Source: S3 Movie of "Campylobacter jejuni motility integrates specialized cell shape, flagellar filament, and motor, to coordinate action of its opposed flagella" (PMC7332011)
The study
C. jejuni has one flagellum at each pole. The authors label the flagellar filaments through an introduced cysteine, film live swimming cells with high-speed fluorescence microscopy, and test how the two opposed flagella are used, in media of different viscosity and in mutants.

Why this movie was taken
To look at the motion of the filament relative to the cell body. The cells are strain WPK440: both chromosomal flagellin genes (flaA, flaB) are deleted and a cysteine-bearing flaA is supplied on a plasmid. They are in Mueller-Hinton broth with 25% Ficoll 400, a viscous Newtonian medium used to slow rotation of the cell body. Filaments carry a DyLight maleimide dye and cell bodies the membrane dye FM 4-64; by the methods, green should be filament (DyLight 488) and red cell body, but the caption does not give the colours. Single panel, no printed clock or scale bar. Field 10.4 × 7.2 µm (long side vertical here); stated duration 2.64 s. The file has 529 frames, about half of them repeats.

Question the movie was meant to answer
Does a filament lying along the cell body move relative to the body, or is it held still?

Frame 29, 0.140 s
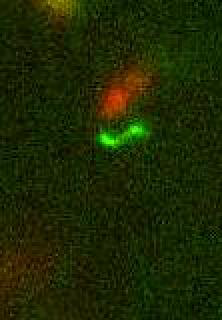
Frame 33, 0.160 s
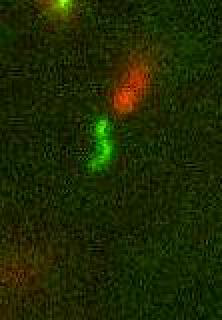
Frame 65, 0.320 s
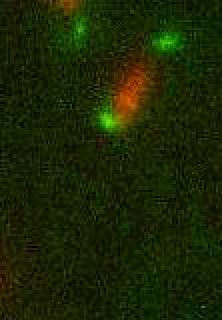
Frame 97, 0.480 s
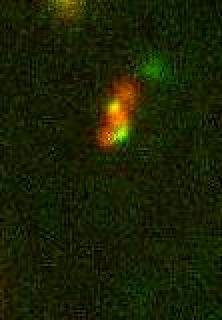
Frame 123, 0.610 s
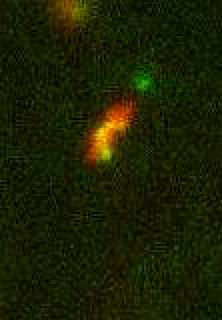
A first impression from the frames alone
Four release-and-rewrap cycles at the same pole with no exchange of leading and trailing roles. Seen: the leading filament leaves the body at about 0.12, 1.02, 1.43 and 2.01 s and rewraps at the same pole each time. The other filament never lies on the body when it can be followed. Established elsewhere: in bipolar flagellates, directional switching is linked to exchange of wrapped and unwrapped states between poles. Inference: these look like interrupted or failed reversals. The poles may be unequal in age, filament length or motor state, or wrapping at the second pole may be blocked in Ficoll or in this FlaA-only strain.

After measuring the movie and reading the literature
Wrapped flagellum lets go, pauses, rewraps same end
In a syrupy medium, one two-flagellum Campylobacter cell unwound its front flagellum four times, backed up briefly and stalled, and all four times wound the same flagellum back instead of handing the job to the flagellum at its other end.

What could not be tested comes first. Motor direction was not read, reversed body rotation could not be shown, no other movie pairs this strain with Ficoll, and only one cell shows both poles.

Campylobacter jejuni has a flagellum at each pole and swims with the leading one wrapped around its body. In the accepted account of a reversal, the wrapped filament unfurls and the opposite one wraps. In this cell that did not happen. I tracked the body and projected the filament signal on its axis: the lower filament leaves the body four times and goes back at the same pole in 4 of 4 (frames). The body is bare during each release, so hidden wrapping by the other filament is very unlikely. In a second cell the visible pole does the same in 3 of 3, with the other pole out of view.

Each release begins with a backward kick of 0.28-0.81 um. Then the cell nearly stops. The released filament is almost still in three releases and slowed in the other. Finally it rewraps with a forward jump, and the run continues in the old direction. The event is better called kick, pause and rewrap than a sustained reversal.

Why does the other flagellum not take over? My first reading was that it was still working. A test with rotating and locked stretches as controls went against this. The upper filament moved at 31-42 Hz in frames 64-200, but had lost that fast motion in 3 of 3 scorable releases and did not regain it after the second. Late in the movie it moves at about the body's slow rate while the wrapped filament still cycles. It was not wholly dead: in release 3 it moved slowly while the body and the other filament were nearly still. In release 1 it is out of focus.

I still favour an aborted exchange, in which the motors briefly reverse or stop and the same filament wraps first on restart. A weak opposite flagellum is a serious rival, because the paper reports that paralysed flagella do not wrap. Ficoll, the FlaA-only plasmid strain and light damage cannot be separated.

The paper uses this movie only to show that the wrapped filament rotates. It describes same-direction run-pause-run only for straight mutants that fail to unwrap, and does not score which filament wraps next (Fig 1). S5 shows normal exchange. Same-pole wrapping cycles are known from one-tuft cells and single visible bundles. This is a new case of a known kind, in one cell.

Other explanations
1) Weak or stalled opposite flagellum (about 30% as the main reason that exchange fails). For: it lost fast motion at release 2 and did not regain it, and is near body-locked after frame 330; paralysed flagella do not wrap according to the paper. In releases 2-4 this fits well. Against: fast motion was present in frames 64-200, between releases 1 and 2; in release 3 the upper filament still moved slowly while body and lower filament were nearly still, so it was not fully paralysed; a second cell also rewraps, though its other pole is unseen.
2) Detachment from torque loss or light damage without a switch (about 12%). For: both filaments slow, nothing moves in release 4, cells slow over the movie. Against: each release has an abrupt backward kick.
3) Second filament wraps unseen (under 3%): body green/red is minimal in every release.
Ficoll or the plasmid FlaA-only strain may favour any of these; not separable here.

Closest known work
Nearest: PMC7332011 (opened, source): exchange after unwrapping, and run-pause-run without unwrapping in straight cells; its reviewer response says singly flagellated cells go from unwrapped to wrapped swimming. What is left as new: full release and same-pole rewrap, 4 of 4, in a helical cell with both flagella visible.
PMC6158295 (opened by passages): bipolar Helicobacter suis; one visible bundle repeatedly wraps and extends (8 transitions, 131 +/- 47 ms); it summarises Murat et al. on Magnetospirillum, with pauses and both flagella in the same configuration. Differs: in the passages read, the opposite bundle was not followed through failed exchanges.
PMC5711944 (opened by passages): Pseudomonas putida, one polar tuft; wrapped to pushing and pulling to wrapped, motor stops; pushing to wrapped not observed. Same-pole cycles are unavoidable there.
PMC12445086 (opened by passages): restates exchange as the rule in C. jejuni.

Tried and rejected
My first version said that exchange failed even while the opposite flagellum was still rotating, from a montage judged by eye. A decorrelation test with rotating and locked stretches as controls went against it: dropped.
Repeated or spliced frames: not found. Bleaching as the cause of bare bodies: rejected, green returns. Reversed body rotation from stripes: inconclusive. Centroid spectra: noisy. Two pixel-spectrum scripts failed; fixed in a check. Frame-to-frame filament angle was also inconsistent (release 4: 22 degrees per frame in a nearly round, almost still spot) and is not used. Longer lower filament: lower/upper green 37k/28k, 19k/25k, 15k/16k in releases 2-4, no consistent excess.

